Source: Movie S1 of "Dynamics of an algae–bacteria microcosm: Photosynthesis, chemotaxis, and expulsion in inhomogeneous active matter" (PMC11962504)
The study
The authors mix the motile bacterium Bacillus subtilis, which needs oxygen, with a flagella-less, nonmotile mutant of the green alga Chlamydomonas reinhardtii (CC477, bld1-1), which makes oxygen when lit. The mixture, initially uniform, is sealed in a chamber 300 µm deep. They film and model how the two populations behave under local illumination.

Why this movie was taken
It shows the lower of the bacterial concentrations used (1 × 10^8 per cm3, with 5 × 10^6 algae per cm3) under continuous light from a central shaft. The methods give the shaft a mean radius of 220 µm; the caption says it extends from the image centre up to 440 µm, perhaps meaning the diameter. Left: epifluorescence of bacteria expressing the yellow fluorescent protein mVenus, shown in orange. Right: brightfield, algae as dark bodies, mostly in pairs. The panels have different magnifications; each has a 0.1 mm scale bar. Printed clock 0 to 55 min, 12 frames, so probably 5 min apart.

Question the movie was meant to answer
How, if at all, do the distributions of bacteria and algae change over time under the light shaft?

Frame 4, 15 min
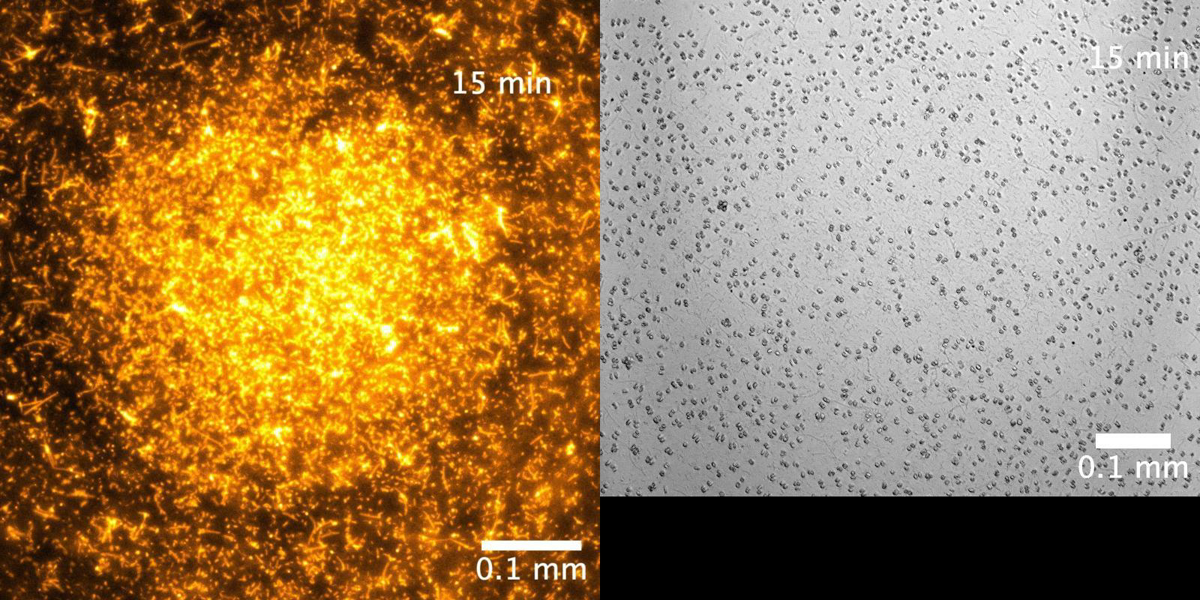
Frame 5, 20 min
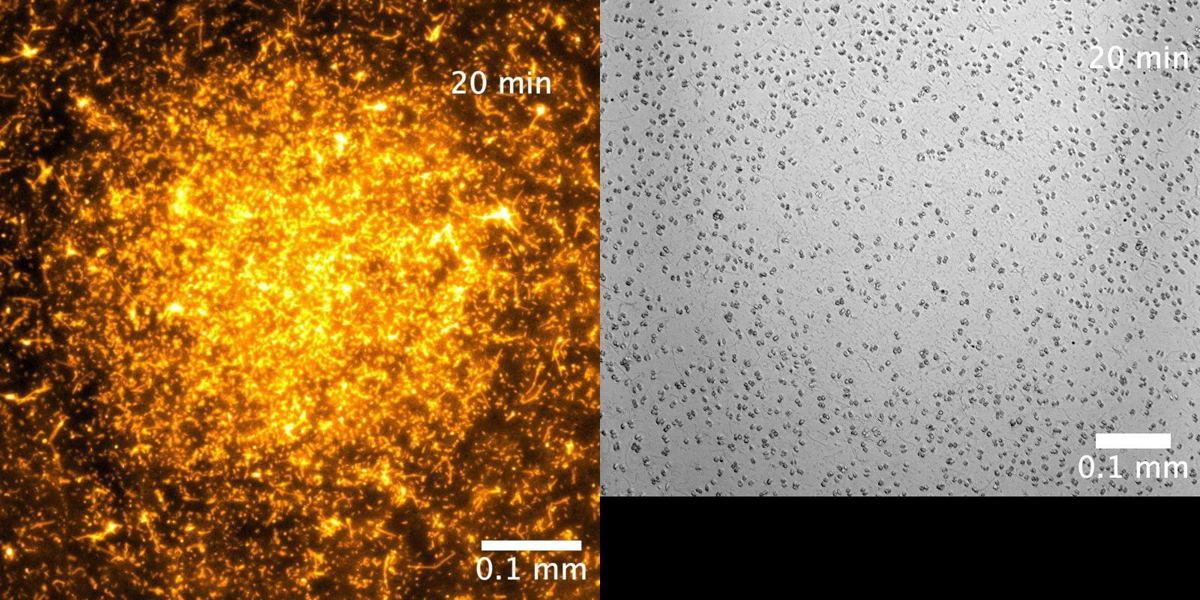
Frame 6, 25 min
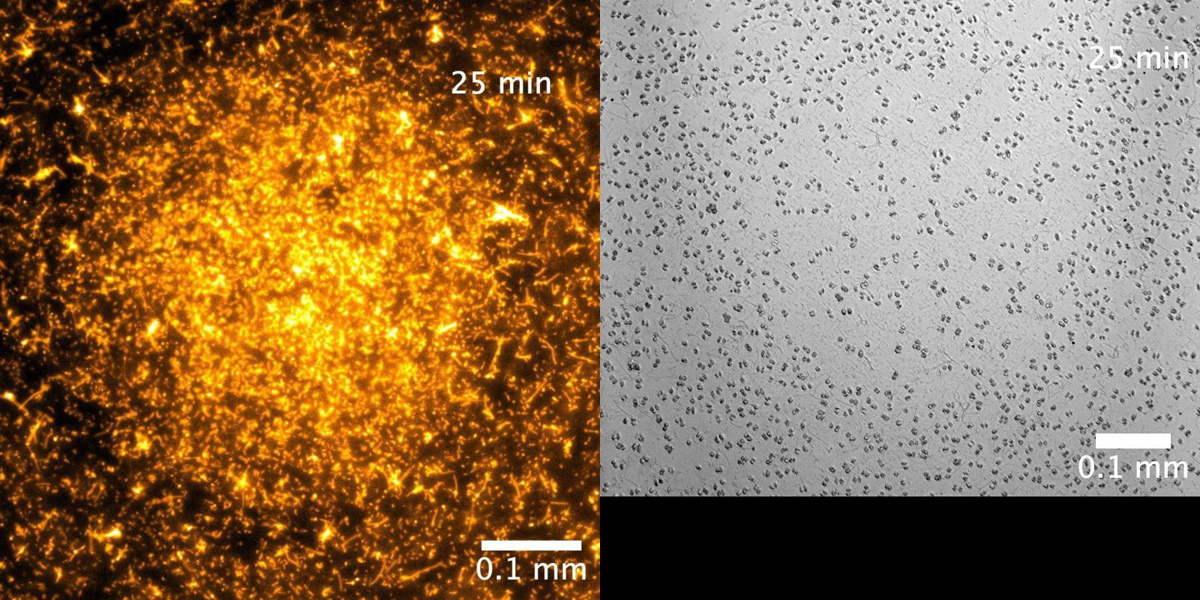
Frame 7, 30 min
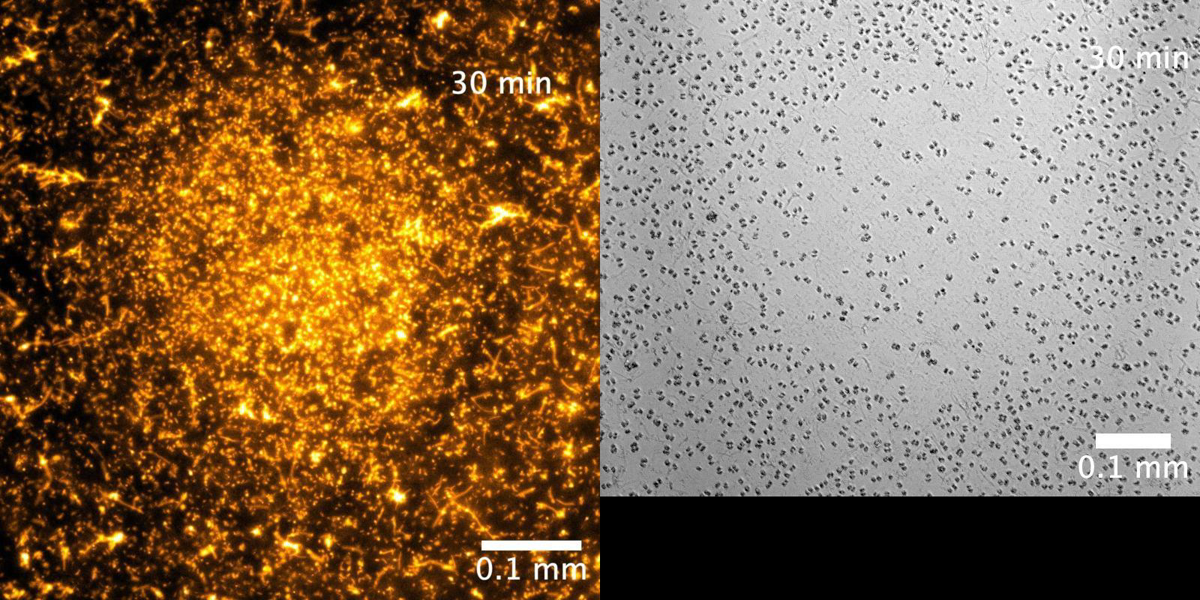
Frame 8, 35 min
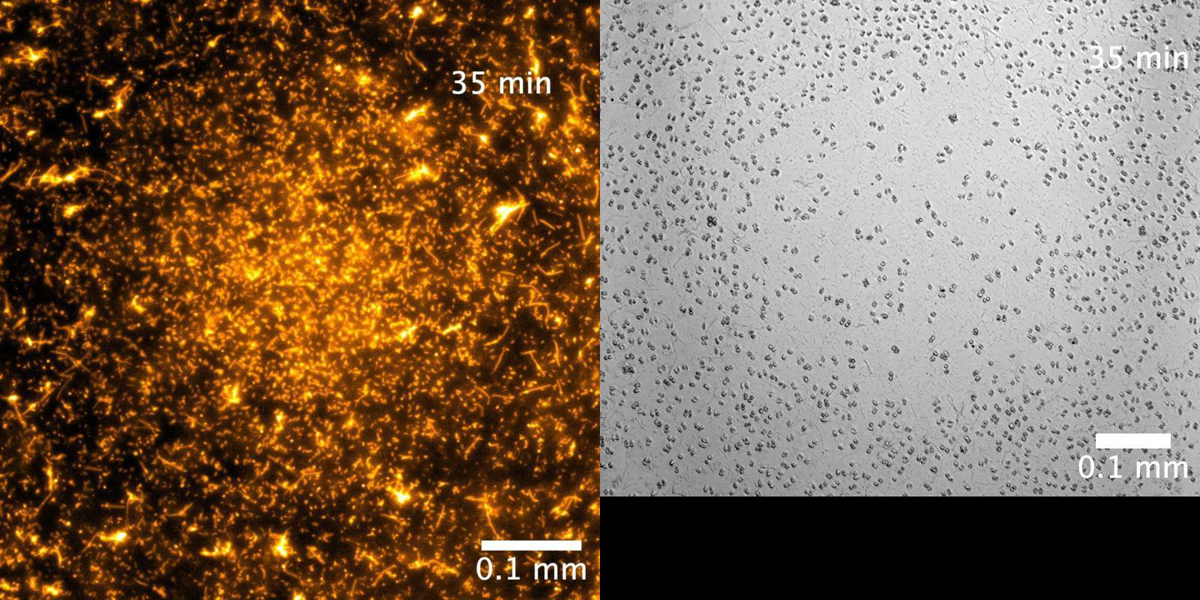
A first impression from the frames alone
Nonmotile algae are expelled from the light into a collar after bacteria crowd in, and do not return. Seen: algae are evenly scattered to 10 min, thin in the light from about 15 min, lose nearly 30% by 20 min and more than half by 55 min. The collar becomes about 45% denser while the total in view hardly changes (counts from the notes), so this is sideways transport rather than loss from focus. Known: bld1 cells lack flagella and cannot swim away. Inference: the oxygen-seeking bacteria physically drive out the oxygen producers, by collisions, active stirring or a pressure-like effect down the bacterial density gradient. That would invert the expected mutual benefit.

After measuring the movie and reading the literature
Oxygen-seeking bacteria drive out the oxygen-making algae
When bacteria crowd into a lit spot for the oxygen that immobile algae make there, about half the algae are carried out into the surrounding dark and do not come back within the hour, which is the source paper's own headline result.

The observation is real and is the source paper's title result. In Movie S1, algal bodies within 200 µm of the void centre fall from 239 to 115 while the total in view stays at 1033-1068 and the region beyond 220 µm gains 19%. All four quadrants lose algae. The algae moved sideways; they did not vanish. The densest collar bin gains a quarter to a third, less than the 45% first reported. Counts stay flat from 40 to 55 min, after the bacterial crowd has faded.

The loss inside the light appears in 3 of 3 movies: S2, 257 to 113, and S3, 164 to 82. Conservation could be checked only in S1, because clumps spoil the S2 outer count and S3 shows only the lit area.

The tests that would settle cause are missing from the movies: nonmotile bacteria, beads, dead algae, an inverted chamber. The paper supplies one absence control, light without bacteria for 40 min (SI Fig. S1), and states that few bacteria give no expulsion in the experimental time. With the timing, this supports a bacteria-dependent process. In S3, drift is nil before 5 min, 1.5 µm/min outward at 5-31 min and weak later. S1 needs about 2.4 µm/min.

The mechanism is inferred. A diffusivity gradient alone is at least 25 times too small. The authors propose a directed flux down the bacterial gradient. Some of my measurements do not fit a purely radial version. In S3 the outward drift is clear in only 2 of 4 quadrants. It comes with a rotation of 2.0 µm/min at 150 µm, as large as the expansion, and a whole-field drift of 1.5 µm/min, both beginning after 5 min. The rotation outlasts the expansion, so it cannot alone be the cause. It is one movie, and 5-min steps in S1 and S2 show no such turn, in a weak test. Gravity is another unaddressed possibility: the algae seem settled, an estimated floor flow is fast enough, and a later study shows this for beads under swimming algae. S2, with more bacteria outside than inside, counts against it. I give the authors' mechanism about 50% and a coherent flow of some kind about 35%.

All main and SI figures were opened; Figs. 2B, 3B, 4, 5B, 6 and S2 show this finding, with a final fraction of 0.53 against my 0.54. 'Inverts mutual benefit' is untested, as no growth or fitness was measured. I score it low: confirmed, and already reported.

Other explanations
1. A coherent mean flow carries the algae. (a) Gravity-driven floor flow under the heavy bacterial crowd. For: algae seem settled (about 2000 bodies per mm2 in one focus, 1500 expected for the whole column); rough estimate 0.9-5.5 µm/min at algal height, enough (assumed cell volume and density); PMC13014229 shows it for dense beads in a 310 µm chamber; the source text does not consider it. Against: in S2, bacterial fluorescence is soon higher outside, yet algae leave; it predicts no swirl. About 20%. (b) A bacteria-driven circulation, with swirl and whole-field drift. For: S3 rotation and translation begin after 5 min. Against: rotation continues at 31-40 min (1.5 µm/min) when expansion is near zero, so swirl alone does not expel; seen in 1 movie; slow leak or stage motion could give the translation. About 15%.
2. Diffusivity gradient alone: 0.06-0.09 µm/min, about 25-40 times too small. About 5%.
3. Light or heat without bacteria: against, checks. About 3%.
4. Focus loss, segmentation, growth or death: against, conserved S1 count and SI statement that neither cell divides. Remainder.

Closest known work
PMC11962504 (source, opened): same result and same proposed mechanism; nothing in the reader's finding is left as new. Only the swirl in Movie S3 was not found in its text.
PMC13014229 (passages opened): swimming Chlamydomonas gather and the resulting convection sweeps dense settled beads away. Same geometry of outcome, mm scale, gravity mechanism.
PMC10344923 (passages opened): beads drift in imposed gradients of E. coli speed; a single bead, no aerotaxis.
PMC6203773 (abstract opening only): B. subtilis vortices set by pillars; no expulsion. PMC11509676, PMC9145994, PMC11116446 (abstract openings only): enhanced tracer diffusion.

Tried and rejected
Drift, focus and threshold artefacts in S1. Collar +45% not reproduced. Pooled drift that looked purely outward proved to be mixed with rotation and translation. Rotation sought in S1 and S2 by pair-displacement statistics: every well-defined peak lies within one 4 µm bin of zero displacement, so some bodies barely moved; a synthetic 10 µm turn was recovered with small jitter but only weakly at the expected 17 µm jitter. So no support, and not a clean negative. Diffusivity gradient as sole cause: too small.

